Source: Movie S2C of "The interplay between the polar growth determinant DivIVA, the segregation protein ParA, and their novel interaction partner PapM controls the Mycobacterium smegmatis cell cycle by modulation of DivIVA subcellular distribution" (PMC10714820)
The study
The authors examine PapM, a protein found in a screen for partners of the chromosome segregation protein ParA, and ask how ParA and PapM relate to DivIVA (Wag31), an essential protein that governs growth at the cell poles of these rod-shaped bacteria.

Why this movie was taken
It is one of three matching time-lapses (wild-type control, parA deletion, papM deletion). This one is the papM deletion strain, producing mCherry-DivIVA in addition to its normal DivIVA. Red is mCherry-DivIVA; grey is the transmitted-light (DIC) image. Single panel. Cells grow in liquid 7H9 medium in a microfluidic chamber at 37 °C, under a 100× objective. There are 40 frames, 10 min apart; the printed clock runs from 0 to 390 min. Scale bar 5 µm. A red arrowhead is drawn on the first frame; its meaning, and the large rounded shapes in the field, are not explained in the text available.

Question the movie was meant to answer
Where is the mCherry-DivIVA signal in cells lacking papM as they grow and divide, and does its position change over time?

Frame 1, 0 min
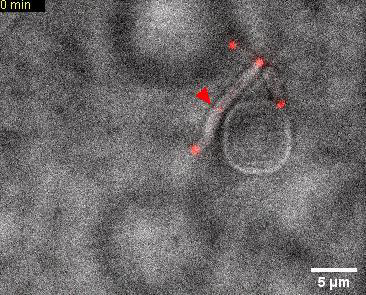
Mycobacterium smegmatis elongates by adding wall at its poles, not along its sides. DivIVA (Wag31) assembles on the inner membrane at each tip and organises the wall-building machinery there. From other work, the old pole usually grows faster (PMC5871693), and DivIVA also gathers at the septum just before division, where the daughters' new poles form (PMC9878328). ParA, which helps segregate chromosomes, binds DivIVA (PMC9298525), and PapM was found as a ParA partner. This strain lacks papM, so the movie asks whether DivIVA still holds the tips and reaches new poles on schedule. mCherry-DivIVA reports that position on top of the untagged protein.

At the start, DivIVA is concentrated at the tips: the clearest rod, roughly 12 µm from end to end, carries a bright focus at each end. A much weaker focus lies somewhat off its middle, beside the arrowhead. That is long for one cell, so this is probably a cell nearing division, or two daughters still joined, with DivIVA gathering at the future poles; DIC does not resolve a septum. Two more foci flank one end of this rod. They could be the far poles of two fainter neighbours meeting it there, or both poles of one arched cell passing behind it. Only later frames can show that, and whether the weak midcell focus matures into poles.

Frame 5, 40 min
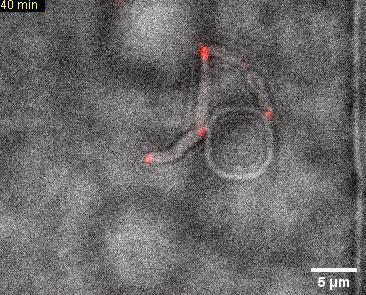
The papM-less cell completes a division site, and DivIVA settles there as it becomes two new poles. The weak midcell focus strengthens within 10 min and nears the brightness of the tips by 20 min, while the old-pole foci stay at their tips. Both halves lengthen meanwhile, from about 6.8 to 8.5 µm and from 5.4 to 6.6 µm, so neither DivIVA recruitment nor elongation visibly stalls without PapM. Between 30 and 40 min the nearly straight pair bends sharply at that focus, from about 175° to 120°. This resembles V-snapping, in which M. smegmatis daughters break apart within about 10 ms and stay joined at a hinge (PMC4999543); they still touch, and their two new poles share one unresolved focus.

The swing carries the longer half's old pole along the arched cell to that cell's far tip, merging their foci. That exposes one continuous arc with no bright focus left where the two had crossed, so the flanking foci are probably the two poles of a single cell. A faint focus near its middle may be its next division site.

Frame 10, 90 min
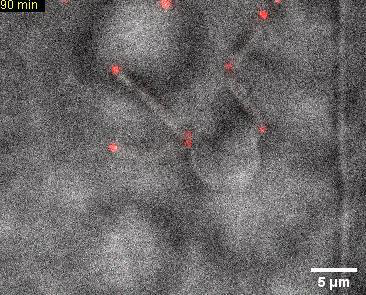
The first pair now has separate DivIVA foci at its two new poles. The daughters fold from roughly 120° to 50° around their contact. Their shared focus is already longer than a lone polar focus at 50 min, where the authors place an arrowhead, and from about 60 min it resolves into two adjoining spots, one per cell. They remain touching, though DIC cannot show whether the walls are fully separated. Both keep elongating (about 8.5 to 11 µm and 6.6 to 8.5 µm, tip to tip), with DivIVA still bright at the old poles.

The merged tip foci part at 50 min, supporting the reading that the arched neighbour is one cell. Its own division site now matures: the faint mid-length focus strengthens from about 60 min while both halves lengthen. The largest movement comes between 60 and 70 min, when one half swings about 60° around that focus and its pole travels some 5 µm, taking the cell from an arch to nearly straight. It then folds the other way by about 25° every 10 min, reaching 120° at 90 min. The jump could be a wall fracture or simply release from the first pair; the later folding probably uses a weakening septal wall as a hinge. The daughters' poles are not yet resolved. So DivIVA recruitment to a division site recurs without PapM.

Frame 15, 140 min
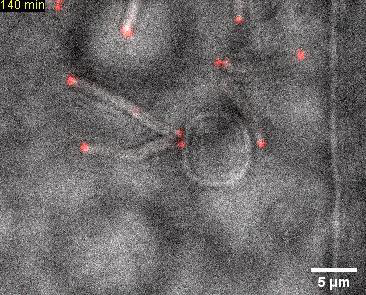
The longer daughter of the first division now starts its own division site. A faint DivIVA focus appears along its length at 130 min and is clearer at 140 min, about 100 min after the V-snap-like bend. The site is asymmetric, about 8.0 µm from the old pole and 5.6 µm from the new one. From other work, faster old-pole growth can produce such an offset. Its shorter sister has no detectable midcell focus yet. This sister is bowed about 1.1-1.4 µm deep without DivIVA at the bend, and the same bow was already there at 40 min, so it is inherited wall shape, not a new division hinge. From 40 to 140 min the old-pole side of the bow gains roughly 3 µm and the new-pole side about 1 µm; if the bow stays fixed in the side wall, the old pole added most of the wall. Tip to tip, the two have grown from about 11 to 13.5 µm and 8.5 to 11 µm.

The second pair folds further, from roughly 120° to 70°, and its shared focus separates into two by about 120 min. This supports the hinging-daughters reading over flow alone. Without PapM, DivIVA therefore still holds old poles, marks both new poles and reaches a next-generation division site.

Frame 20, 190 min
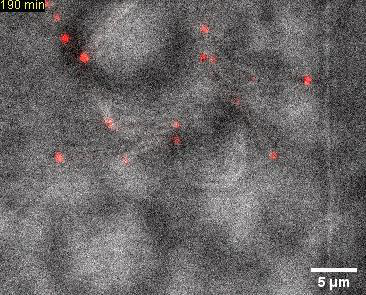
All four daughters have now placed DivIVA at a next-generation division site, so recruitment recurs across both sister pairs without PapM. The shorter sister of the first division gains its midcell focus at 170 min, about 40 min after the longer one, and both daughters of the second pair show faint ones by 180-190 min. Each site lies nearer the new pole (about 10.6 and 7.6 µm to either side in the longest cell, 6.0 and 4.9 µm in the smallest). In the longest cell the site serves as a landmark: since 140 min the old-pole side has gained about 2.6 µm and the new-pole side about 2.0 µm. If the site does not slide, both poles are building wall, the old one somewhat faster. The spread in timing probably reflects differing birth sizes and growth.

The longest cell lengthens from about 13.5 to 18 µm along its two halves and bends progressively at its DivIVA focus, to roughly 120°. The gradual bend suggests growth against obstacles, perhaps concentrated at a weakening septum, rather than an abrupt snap; no paired new poles are resolved. The shorter sister's new focus lies within the stretch of wall that was already bowed. This could be chance, or DivIVA or the division machinery could favour the curved stretch.

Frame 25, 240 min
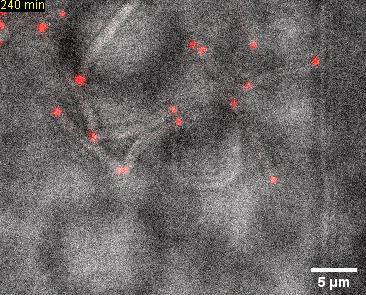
The shorter daughter of the first division is now the first of its generation to hinge abruptly at its DivIVA site. Its bend sharpens from about 155° to 120° between 190 and 200 min, some 30 min after the focus appeared, then tightens slowly to about 100°. The focus reaches most of its brightness by 200-210 min and then widens from about 0.9 to 1.3-1.4 µm by 230-240 min, longer than a lone polar focus, probably two new poles forming side by side. Its longer sister started earlier yet bends only gradually, to about 95°. The arrowhead at 210 min marks its DivIVA site, which looks elongated at 200-220 min, but no lasting pair resolves.

Both daughters of the second pair strengthen their midcell foci to near-polar brightness. The smaller one begins to fold at its focus, from about 155° to 120°, most of it after 220 min, while the other stays almost straight. All four cells keep elongating (about 18 to 23 µm in the longest, 11 to 14.5 µm in the smallest, along their halves), with DivIVA held at the old poles. Without PapM, DivIVA therefore still persists at old poles and accumulates at division sites, though the cells do not progress in step.

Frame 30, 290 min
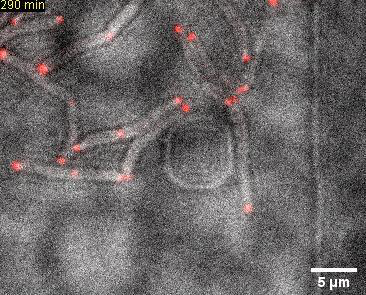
The longest cell now resolves two new poles, and its daughters are already setting up their own divisions. Its midcell DivIVA focus elongates at 270 min and splits by 280 min into two spots about 2 µm apart, probably one per daughter, so its gradual bend was a division hinge after all. The inner daughter gains a midcell focus at 250 min, before those poles resolve; the outer one follows at 280 min. The arrowheads on both suggest that the authors are marking new division-site foci. The shorter sister also gains a faint focus in its outer half by 290 min, while its older site stays a broad, unresolved spot. These foci again lie nearer the more recent division site.

In the second pair, the smallest cell folds at its DivIVA site from about 120° to 65°, steadily rather than in one snap; its sister bends only slightly. Without PapM, DivIVA thus remains at established poles while reaching successive division sites.

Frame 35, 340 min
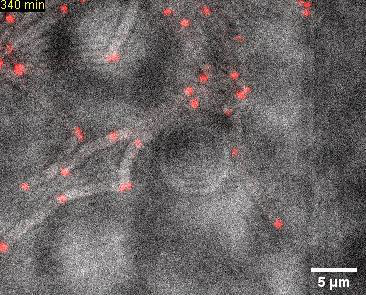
The longest cell's two daughters are now clearly separate. Their sibling new poles slide steadily past each other, from about 2 to 4.6 µm apart, each keeping its DivIVA focus; growth of both cells probably drives this. The outer daughter's division site, arrowed at 330 min, folds from about 115° to 90°. Its focus brightens and is elongated from 330 min, probably the start of two new poles.

The shorter sister of the first division begins its next round before its own pair resolves. Its older site remains one unresolved focus, but at about 1.5-1.9 µm long, against under 1 µm for most lone polar foci, it probably already holds two new poles side by side. A new focus appears in its inner half, a trace at 330 min and plain at 340 min, while the outer one strengthens and bends to about 150°. Thus each half starts its next division while the siblings still touch.

In the second pair, one arm gains a focus from 320 min, about 4.4 µm from the recent division site and 9.5 µm from the old pole, and bends slightly there. The foci at the pair's two hinges regroup into three spots, probably their new poles, though crowding obscures ownership. Without PapM, DivIVA still marks poles and successive sites, repeatedly off-centre.

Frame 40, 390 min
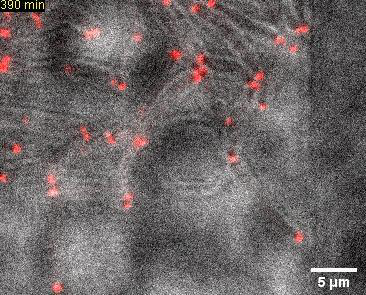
The papM-less lineage carries its next divisions forward as the movie ends, with DivIVA still at the poles and division sites. The shorter sister of the first division finally separates its older site's DivIVA into two spots about 1 µm apart by 390 min, probably sibling new poles. Its outer half folds fastest, from about 150° to 100° between 340 and 360 min, then slowly to 80°, as if a septal wall partly gave way. The focus beside that hinge belongs to the inner daughter of the longest cell, so these two are not sibling poles.

The outer daughter's focus also resolves into two adjoining spots while its fold tightens to about 70°. The inner daughter's site, arrowed at 350 min, elongates by 390 min. A neighbouring folded cell resolves its hinge focus into two spots at about 350 min, then gains a faint focus in each arm from 360-370 min, so there the siblings' new poles separate before the next sites appear.

DivIVA therefore repeatedly reaches new poles without PapM, but judging subtler changes in timing or amount needs the wild-type movie.

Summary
*M. smegmatis* elongates at its poles, where DivIVA organises wall synthesis. DivIVA also gathers at each division site, so the daughters inherit it at their new poles. Without PapM, this cycle repeated through successive divisions over 390 min. At 0 min, DivIVA marked the tips strongly and one midcell site weakly. That site approached polar brightness by 20 min, bent sharply at 30-40 min and resolved into two adjoining new-pole foci from about 60 min. A neighbouring cell repeated the sequence, swinging about 60° at 60-70 min, folding the other way to 90 min and resolving by about 120 min. All four daughters then gained next-generation sites between 130 and 190 min, out of step with one another. The longest cell resolved two new poles by 280 min; one half had begun a new site at 250 min and the other did so at 280 min. Its shorter sister resolved its own pair only by 390 min. Cells kept elongating throughout. Folding probably reflects daughters hinging at a weakening septum, although DIC does not show septa directly.

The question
In papM-deleted cells, mCherry-DivIVA sits at old poles, appears at off-centre division sites and ends up at both new poles. Individual polar foci mostly stay at their tips. The change is the repeated appearance, strengthening and splitting of division-site foci, seen at 0-60 min, 40-120 min and 130-280 min, with further sites at 250-390 min. The movie answers the localisation question clearly for the traceable cells. The wild-type movie shows the same sequence of poles, division site and paired new poles, so PapM is not needed for it. If the unexplained arrowheads mark site appearance and splitting, these are 50-100 min apart here, 20-70 min in wild type and 80-100 min without parA. That may hint at a longer stay at the division site, but there are only three to six sites per strain and the ranges overlap here with wild type. Untagged DivIVA is invisible, display brightness differs between movies, and late crowding obscures ownership of some foci.

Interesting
1. DivIVA can start the next round before the previous sibling poles resolve: at 250 min in the longest cell (resolved 280) and 280-290 min in its sister (resolved 390). Separation may lag behind recruitment, making joined chains of up to about 23 µm. However, the sister's old site was already wider than a lone focus by 230-240 min, so part of the delay is optical. A wild-type cell shows the same order, with a new site at 180-190 min and siblings resolved at 210, so it is not specific to PapM loss. Membrane and fluorescent D-amino-acid labelling in all three strains would date septation.

2. Measured division sites lie nearer the more recent pole, already at first detection (7.9 versus 5.0 µm at 130 min). One study placed new septa at mid-cell, with poles growing at rates differing more than twofold (PMC3438161). Either DivIVA arrives after uneven growth has shifted the site, or the site is chosen off-centre. In the longest cell, the old-pole side gained about 5.4 µm and the new-pole side 3.9 µm between 140 and 240 min, so uneven growth contributes if the site is a fixed landmark. Pulse-chase wall labelling with a chromosome marker would separate the two.

3. Some joints bend abruptly (30-40 and 190-200 min), others over an hour or more. In *M. smegmatis* the break itself takes about 10 ms, and resistance to rotation can leave daughters aligned (PMC4999543). Gradual folding may thus be growth of already broken but restrained daughters, or a partial rupture. Confidence is low, given 10-min sampling. Faster imaging in straight channels, with wall staining, would test this.

